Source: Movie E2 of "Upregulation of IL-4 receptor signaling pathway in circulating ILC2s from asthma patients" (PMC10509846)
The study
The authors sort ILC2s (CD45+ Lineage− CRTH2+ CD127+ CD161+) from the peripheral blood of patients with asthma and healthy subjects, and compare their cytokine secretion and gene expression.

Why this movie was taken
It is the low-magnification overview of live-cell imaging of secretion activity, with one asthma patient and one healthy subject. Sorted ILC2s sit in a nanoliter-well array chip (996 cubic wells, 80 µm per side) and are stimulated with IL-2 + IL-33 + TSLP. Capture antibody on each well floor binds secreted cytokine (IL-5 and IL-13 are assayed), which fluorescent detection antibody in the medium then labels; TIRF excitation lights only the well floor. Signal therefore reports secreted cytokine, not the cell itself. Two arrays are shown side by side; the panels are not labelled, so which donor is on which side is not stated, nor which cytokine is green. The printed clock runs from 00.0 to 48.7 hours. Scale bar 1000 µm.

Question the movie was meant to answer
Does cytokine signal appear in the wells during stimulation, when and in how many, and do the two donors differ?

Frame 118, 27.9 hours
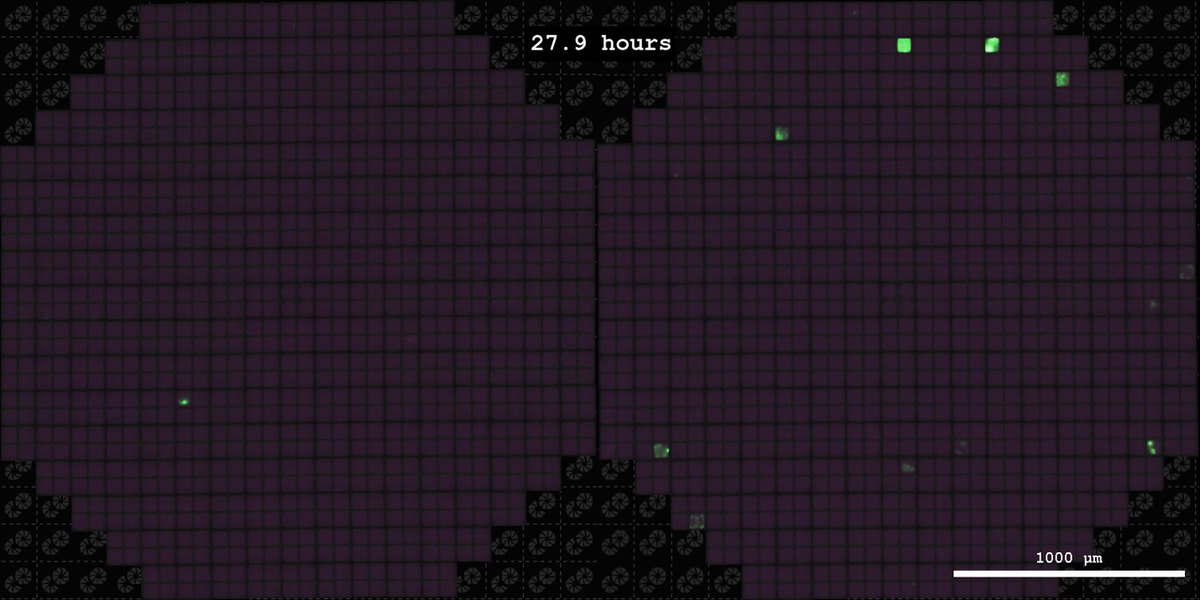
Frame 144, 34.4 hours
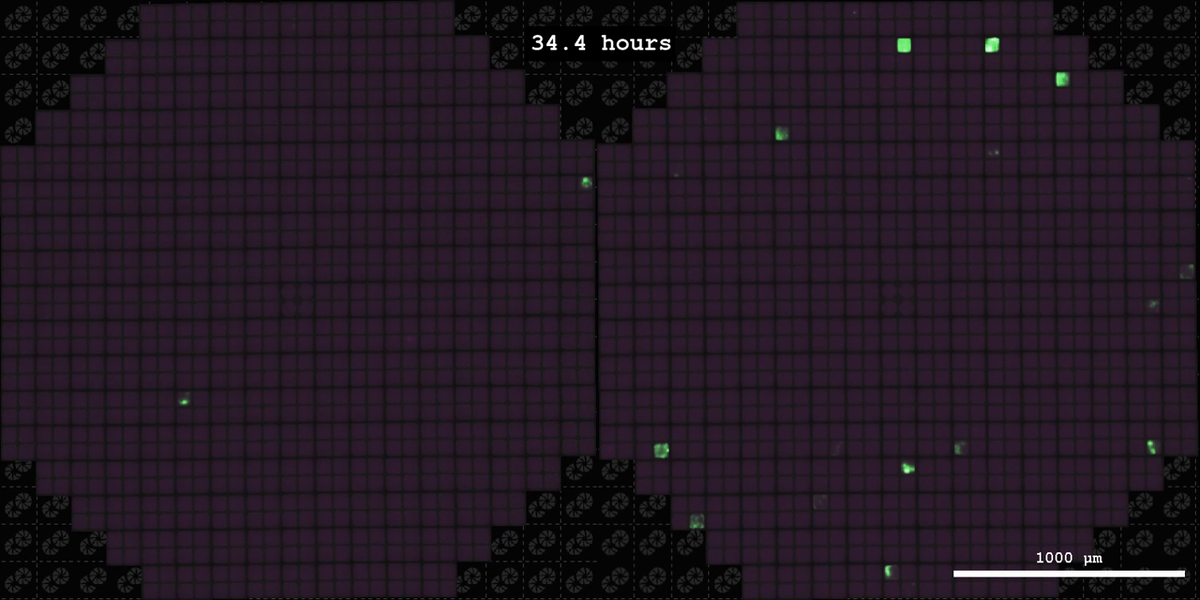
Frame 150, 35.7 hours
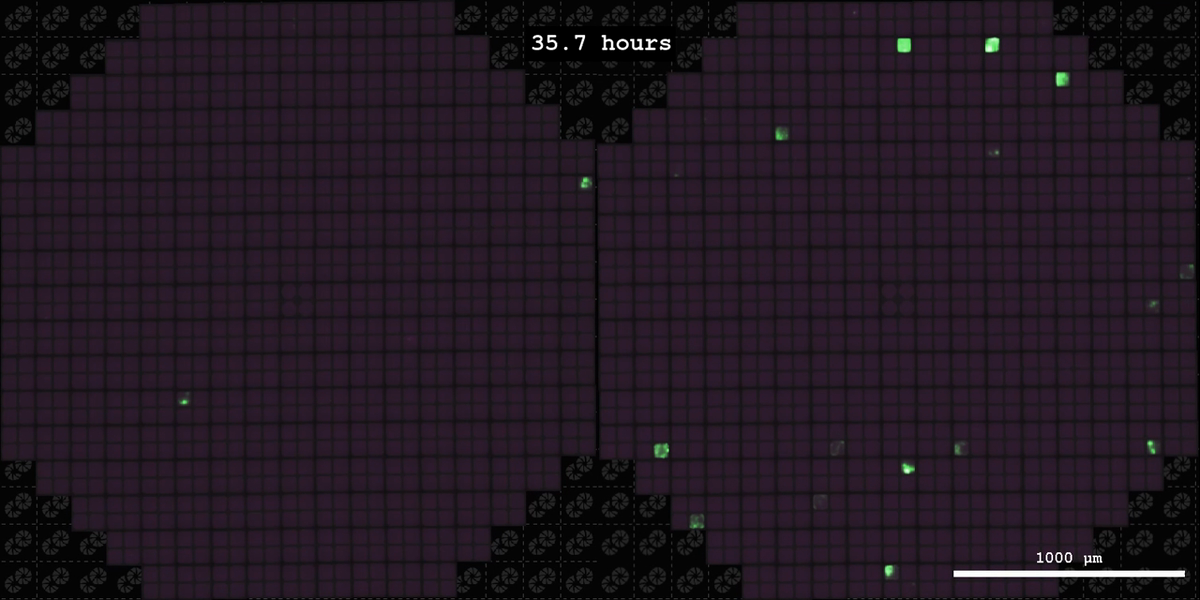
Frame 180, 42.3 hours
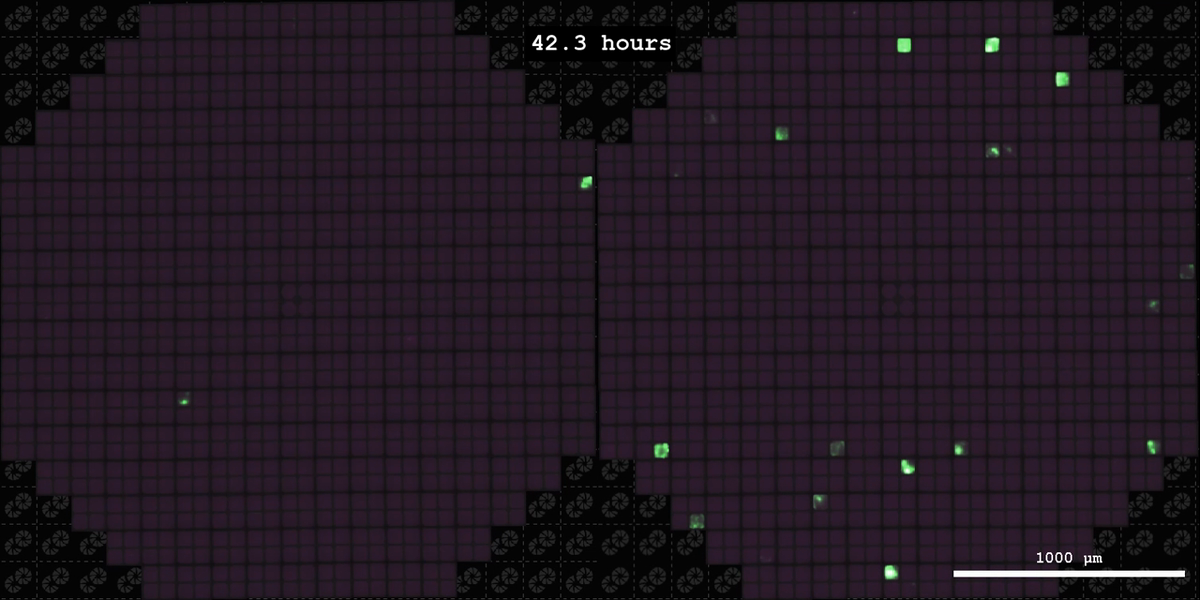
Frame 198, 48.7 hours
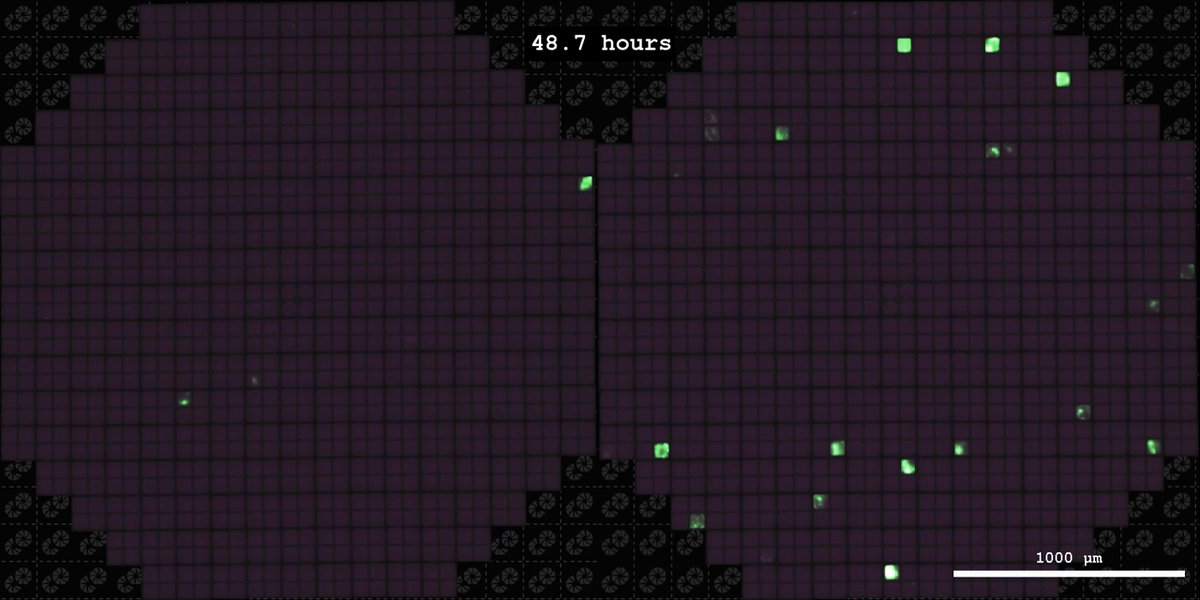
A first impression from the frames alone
Two faint, diffuse secretors switch to strong focal output within hours of each other. Frames: both wells hold weak, floor-wide or wall-tracing deposit for hours. One then gains a bright focus between 41.0 and 42.3 h, and the other by 43.6 h with a steep further rise by 44.9 h. Inference: this could be a low-to-high output switch with a long trickle phase, and the near coincidence in nearby wells hints at a shared local cue. Alternatives are a roaming or floating cell settling on the floor, where capture is more efficient, division, or chance timing.

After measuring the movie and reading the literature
Two immune cells secrete in late, uneven bursts
In 2 of 18 wells, faint cytokine deposits built up for hours before a bright spot appeared within one 80-minute step; uneven secretion by this cell type is already published, and whether the two neighbouring wells' similar timing means anything cannot be settled from so few wells.

The missing test comes first: E2 shows no cells, so why the two wells brighten cannot be tested here. What follows separates what is seen from that cause.

ILC2s from an asthma patient (array identity from Fig 3B) sit in wells whose floors capture secreted cytokine. The stain is cumulative, so its slope reports delivery to the floor. Two wells 237 um apart hold faint, floor-wide or wall-following stain for about 8-11 h. B gains a compact spot between 41.0 and 42.3 h, A by 43.6 h, rising further by 44.9 h. Background is flat. Slopes rise from 3.6 to 30.8/h in B and from 6.4 to 35.4 then 56.7/h in A, so stain is added, not rearranged. "Switch to strong output" fits A only; B falls back to 4.9/h at once.

This steep form is uncommon: 3 of 18 wells (A, B, r5) exceed 30/h and fourfold; 6 of 18 do so at 8/h; only A and B also turn from faint to focal.

E1, with bright field, is one cell. Its IL-5 slope goes from 0.7 to 7.8/h while the cell is in focus before and after, so settling is not required. Yet three intervals ending with the cell out of focus are slower than most in-focus ones (2.2-3.9 against 3.6-13.2/h), so settling can contribute. One division brought no IL-13 step. I favour bursting by motile cells, about 70%, untested in A and B.

The neighbour question is unresolved. By steepest rise, distance does not predict timing in 16 wells (p 0.14-0.15), and A's other near neighbour r15 differs by 13 h. By time to half-maximum rate, near pairs are more alike than shuffled (8 pairs, p 0.003), even without A and B (p 0.002). This choice was made after the fact among eight definitions, weakens at 500 um, and distance correlations vanish without four early top wells. Loading, gradients or related cells could also give it. A shared cue stays at about 7%.

The source paper reports gradual production by moving cells and percentages of producing wells; Fig 3B's 36 and 48 h panels straddle the change without comment. The nearest paper, PMC11109006, reports fluctuating human ILC2 secretion (about 20 h cycles) and, in mouse cells, signal beside the moving cell. These two wells add faster examples of that known unevenness.

Verdict: observation confirmed with one correction; low-to-high change supported for A, a single burst for B; neighbour cue not established.

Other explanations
1. Settling of a floating or wall-climbing cell, changing capture not secretion (contributes in A or B about 30%, overlapping the main account). FOR: E1's three intervals ending with the cell out of focus have IL-5 rates 2.6, 3.9, 2.2/h, against 3.6-13.2/h in 12 in-focus intervals at 14.4-35.7 h (one-sided p 0.009, one cell). A's increments at 38.4-42.3 h are weak and diffuse. AGAINST: E1's 14.4 h burst occurs with the cell in focus before and after; A begins as a thin track, suggesting floor contact (inference); B goes quiet with its spot unmoved.
2. Shared local cue (about 7%). AGAINST: steepest-rise time versus distance, 16 right-array wells, rho 0.11, p 0.14-0.15; 8 near pairs' median difference p 0.29; 1 of 2 near neighbours of A (r15, 314 um) differs by 13 h. FOR: with time to reach half the maximum rate, A and B are 1.3 h apart, 5 of 8 near pairs differ by 2.7 h or less, near-pair median p 0.003 and rho 0.22, p 0.02. Near-pair similarity survives removing A and B (p 0.002) or r1-r4 (p 0.011), but fades at a 500 um cut (p 0.13). I chose among 8 timing definitions without correction, and only some are significant, so this is unresolved. At least one near pair within 1.4 h arises in 55% of shuffles.
3. Related cells, loading or a surface/temperature gradient (about 10% for any timing similarity): the same group saw divided hILC2s overflow into neighbouring wells, but A and B are not adjacent.
4. Division (about 7%). AGAINST: in E1's one division, IL-13 rate is flat, 5.1, 5.7, 5.8/h. Untested in A, B.
5. Death and spill: about 3%. Display artefact: about 1% (flat background; different time points).

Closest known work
PMC11109006 (opened in passages): nearest. Same group, assay, human blood ILC2s and stimuli including IL-2+IL-33+TSLP. Reports fluctuating synchronized IL-5/IL-13 secretion (about 20 h cycles), hyperactive cells with prolonged secretion, slightly active cells that stop within 10-30 h, and (mouse) signal following the moving cell. Differs: no faint-for-hours-then-one-focus description or neighbour timing in the passages read; it does note overflow of divided cells into neighbouring wells.
PMC10482971 (opened in passages): LCI-S of ILC2s; wide latency within 60 h in human cells; transient IL-4 secretion for hours.
PMC10365996 (opened in passages): IgG secretion with linear, plateau and plateau-then-rise profiles in other cells.
PMC11254380 (opened in passages): PBMC cytokine secretion, simultaneous or sequential.
Left as new: two examples of a rapid faint-to-focal rise; the neighbour question is open.

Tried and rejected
- My first claim that A and B are not special: narrowed. At 30/h only 3 of 18 wells qualify.
- My first claim that the neighbour link fails: narrowed. It rested on steepest-rise time only; other timing definitions gave positive results.
- Onset versus distance: rho 0.31, p 0.007, near-pair p 0.008, not explained by A and B (p 0.016 without them), but absent without the four early top wells r1-r4 (rho -0.03, p 0.57). All distance correlations vanish without r1-r4.
- Colour: blue/green in A 0.3 then 0.4; in B 0.5-0.6 then 0.45. No consistent IL-13-first phase.
- Division as trigger: no IL-13 step in E1 (1 division).
- Late totals in bright wells are clipped; not used.
- Healthy array: only 2 clear wells, neither meeting the rise criterion; too few to compare donors.

